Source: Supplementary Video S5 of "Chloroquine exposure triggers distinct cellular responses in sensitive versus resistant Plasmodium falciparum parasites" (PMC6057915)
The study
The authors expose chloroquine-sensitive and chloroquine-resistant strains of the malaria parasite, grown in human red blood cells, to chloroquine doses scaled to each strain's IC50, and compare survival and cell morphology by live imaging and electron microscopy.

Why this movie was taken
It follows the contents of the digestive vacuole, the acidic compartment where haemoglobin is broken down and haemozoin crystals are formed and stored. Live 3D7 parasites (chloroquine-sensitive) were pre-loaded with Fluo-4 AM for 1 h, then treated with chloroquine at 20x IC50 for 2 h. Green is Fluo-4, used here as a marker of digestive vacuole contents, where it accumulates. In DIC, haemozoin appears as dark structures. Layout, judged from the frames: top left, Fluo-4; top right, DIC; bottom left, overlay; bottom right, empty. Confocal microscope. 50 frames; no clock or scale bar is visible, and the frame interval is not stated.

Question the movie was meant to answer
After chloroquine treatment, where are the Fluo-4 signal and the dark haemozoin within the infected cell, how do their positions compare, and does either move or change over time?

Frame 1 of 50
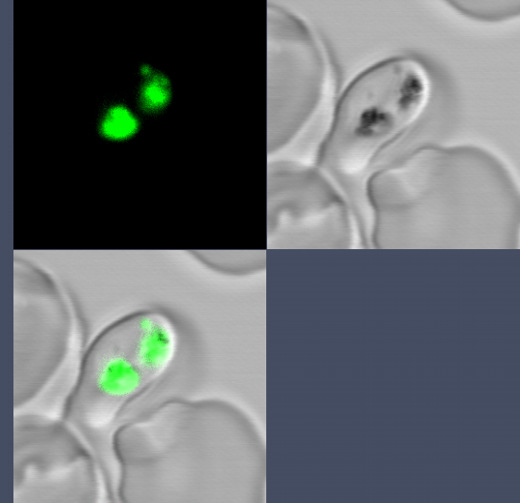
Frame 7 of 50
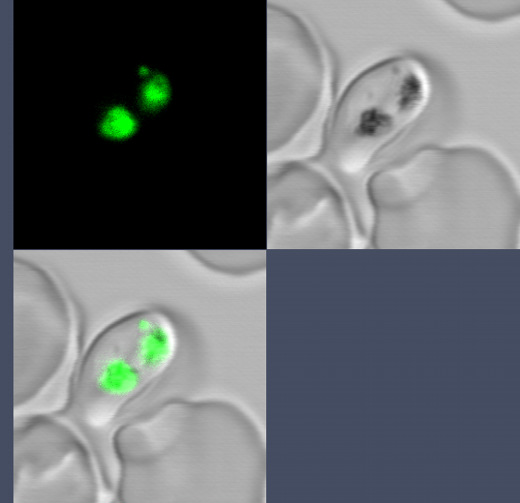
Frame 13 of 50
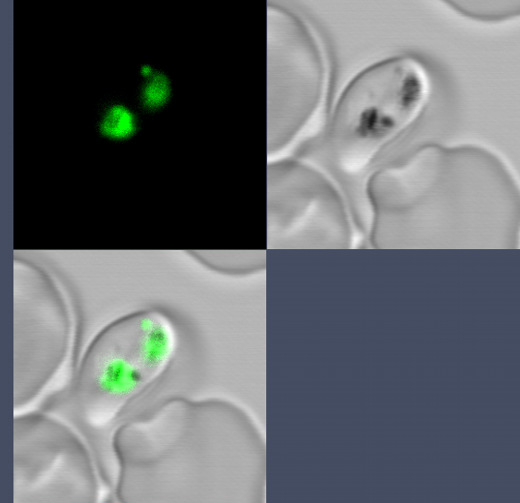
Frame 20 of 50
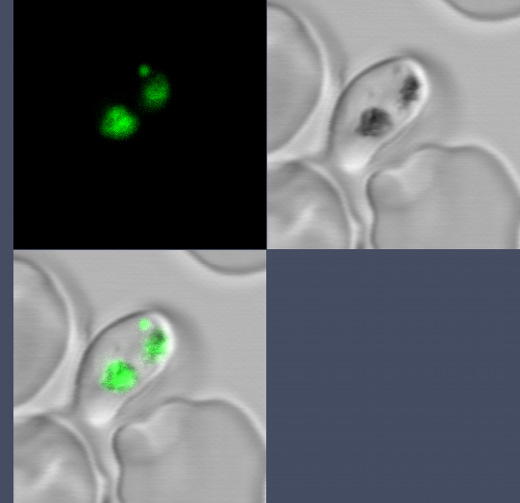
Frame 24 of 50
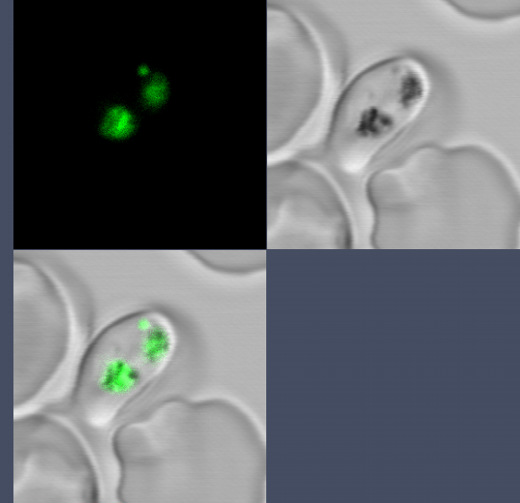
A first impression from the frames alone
A minor compartment holds both Fluo-4 and probable haemozoin apart from the main vacuole. Seen: a compact dye spot and a faint dark spot stay together in every frame shown and wander by the same small steps. Known from the background: the dye was loaded before chloroquine and marks vacuole contents. Inference: this is probably a piece of, or a vesicle from, the digestive vacuole carrying pigment, so vacuolar contents may be split into several compartments after the drug. It is already there at frame 1, so its formation is not seen, and a normal small haemoglobin-digesting vesicle that took up dye directly remains possible.

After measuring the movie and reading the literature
Small dyed pigment-like body beside malaria parasite's vacuole
In one chloroquine-treated, malaria-infected red cell, a small dark spot and a small patch of vacuole dye stay together in all 50 frames as one body apart from the large vacuoles, and the authors already arrow what appears to be this same body in their Figure 5B.

What could not be tested comes first. Only this movie has the dye channel, so the pairing of dye and dark spot rests on 1 body in 1 infected cell. Crystal content, budding and the drug as cause are untested here.

Chloroquine disturbs the digestive vacuole, where the parasite breaks down haemoglobin and stores haem as haemozoin. The first reader saw a small dyed body with a dark partner, apart from the large vacuoles, and suggested that vacuole contents had been split.

The observation holds. The dye spot was fitted in 50 of 50 frames, and its dark partner was darker than all six empty control sites in 50 of 50. The two move as one: positions correlate at 0.85 and 0.96, steps at 0.81 and 0.97, against at most 0.30 for time-shifted tracks. A second dark spot does not follow (0.10, -0.05). The upper vacuole follows weakly at best (up to 0.34), which is not zero. Dye dips between the body and that vacuole in 50 of 50 frames, least clearly early on. A thin out-of-plane neck cannot be excluded.

The interpretation is partly supported. Dye plus darkness fits a pigment-carrying compartment, but the body is present from frame 1. By eye, similar dark spots are clear in 1 of 4 other movies, the treated sensitive parasite. An automated counter also marked 1.2-2.4 spots per frame in the other three, on edges and folds in the frame inspected, so it does not support a clean split.

The paper already reports this. Fig. 5B arrows what appears to be this body. The text calls such bodies dark cytosolic structures and infers origin from the vacuole; Figs 3, 4, S2 and S3 show them, and S1 and S4 show resistant or untreated parasites without them. Dye does not prove origin: Fluo-4 is pumped by PfMDR1, so a vesicle carrying that pump could load itself (inference). The nearest outside paper, PMC3374814, describes secondary PfCRT-lined compartments in untreated schizonts and leaves pinching-off or failed fusion open.

Two side leads were checked. Slower dye loss in the small body (0.74 left against 0.27 and 0.33) does not last: the large bodies saturate early, the small one brightens first, and from frame 31 it declines faster than the upper vacuole (-0.021 against -0.017). The second dark spot has no dye above the neighbouring halo, but its identity is unknown. What is left as new is the tracking of one body. The finding is real, guessed reasonably, and already published.

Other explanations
1. A haemoglobin-digesting vesicle or secondary vacuole that did not fuse and took up dye itself (about 0.25). For: untreated PfCRT-GFP schizonts can carry a separate PfCRT-lined compartment around possible haemozoin, with pinching-off or failed fusion left open; Fluo-4 is pumped by PfMDR1. Against: different stage; the paper reports none in untreated parasites by EM (3D7 n = 17, Dd2 n = 29). This rival concerns origin and overlaps with the best reading.
2. A lobe joined to the upper vacuole out of plane (about 0.1). For: touching outlines in frame 1, r = 0.34 on one axis. Against: dye dip in 50 of 50 frames and near-absent shared motion on the other axis. A thin neck out of plane cannot be excluded; there is no z-stack.
3. Lipid body or other organelle without pigment (about 0.1). For: neutral lipid bodies look alike. Against: strong vacuole dye.
4. Crosstalk, drift or jitter (<0.03). Against: checks.

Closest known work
PMC6057915 (source, opened): same cell, same body, same reading. What is left as new is only the tracking.
PMC3374814 (opened, passages): nearest outside paper. Untreated PfCRT-GFP schizonts can have a separate PfCRT-lined compartment around possible haemozoin, with pinching-off or failed fusion left open; differs in stage, membrane marker and absence of drug.
PMC4501111 (opened, passages): Fluo-4 accumulates in the vacuole through PfMDR1; no small satellites in the passages returned.
PMC4245143 (opened, passages): chloroquine did not change PfAtg8 puncta; weak evidence against an autophagosome reading.
PMC12146344 (abstract only): chloroquine with vacuole permeabilisation and eryptosis; different outcome.

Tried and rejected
First DIC tracking locked onto the cell edge (discarded). The Gaussian DIC fit hit its bounds (r = 0.68, 0.88) and was replaced by a band-passed minimum. Automated spot counting in S1-S4 was not specific. Slower dye loss in the small body was rejected as a finding: large bodies saturate up to frame 26, the small body brightens first, which suggests focus or position change, and late slopes do not differ consistently.

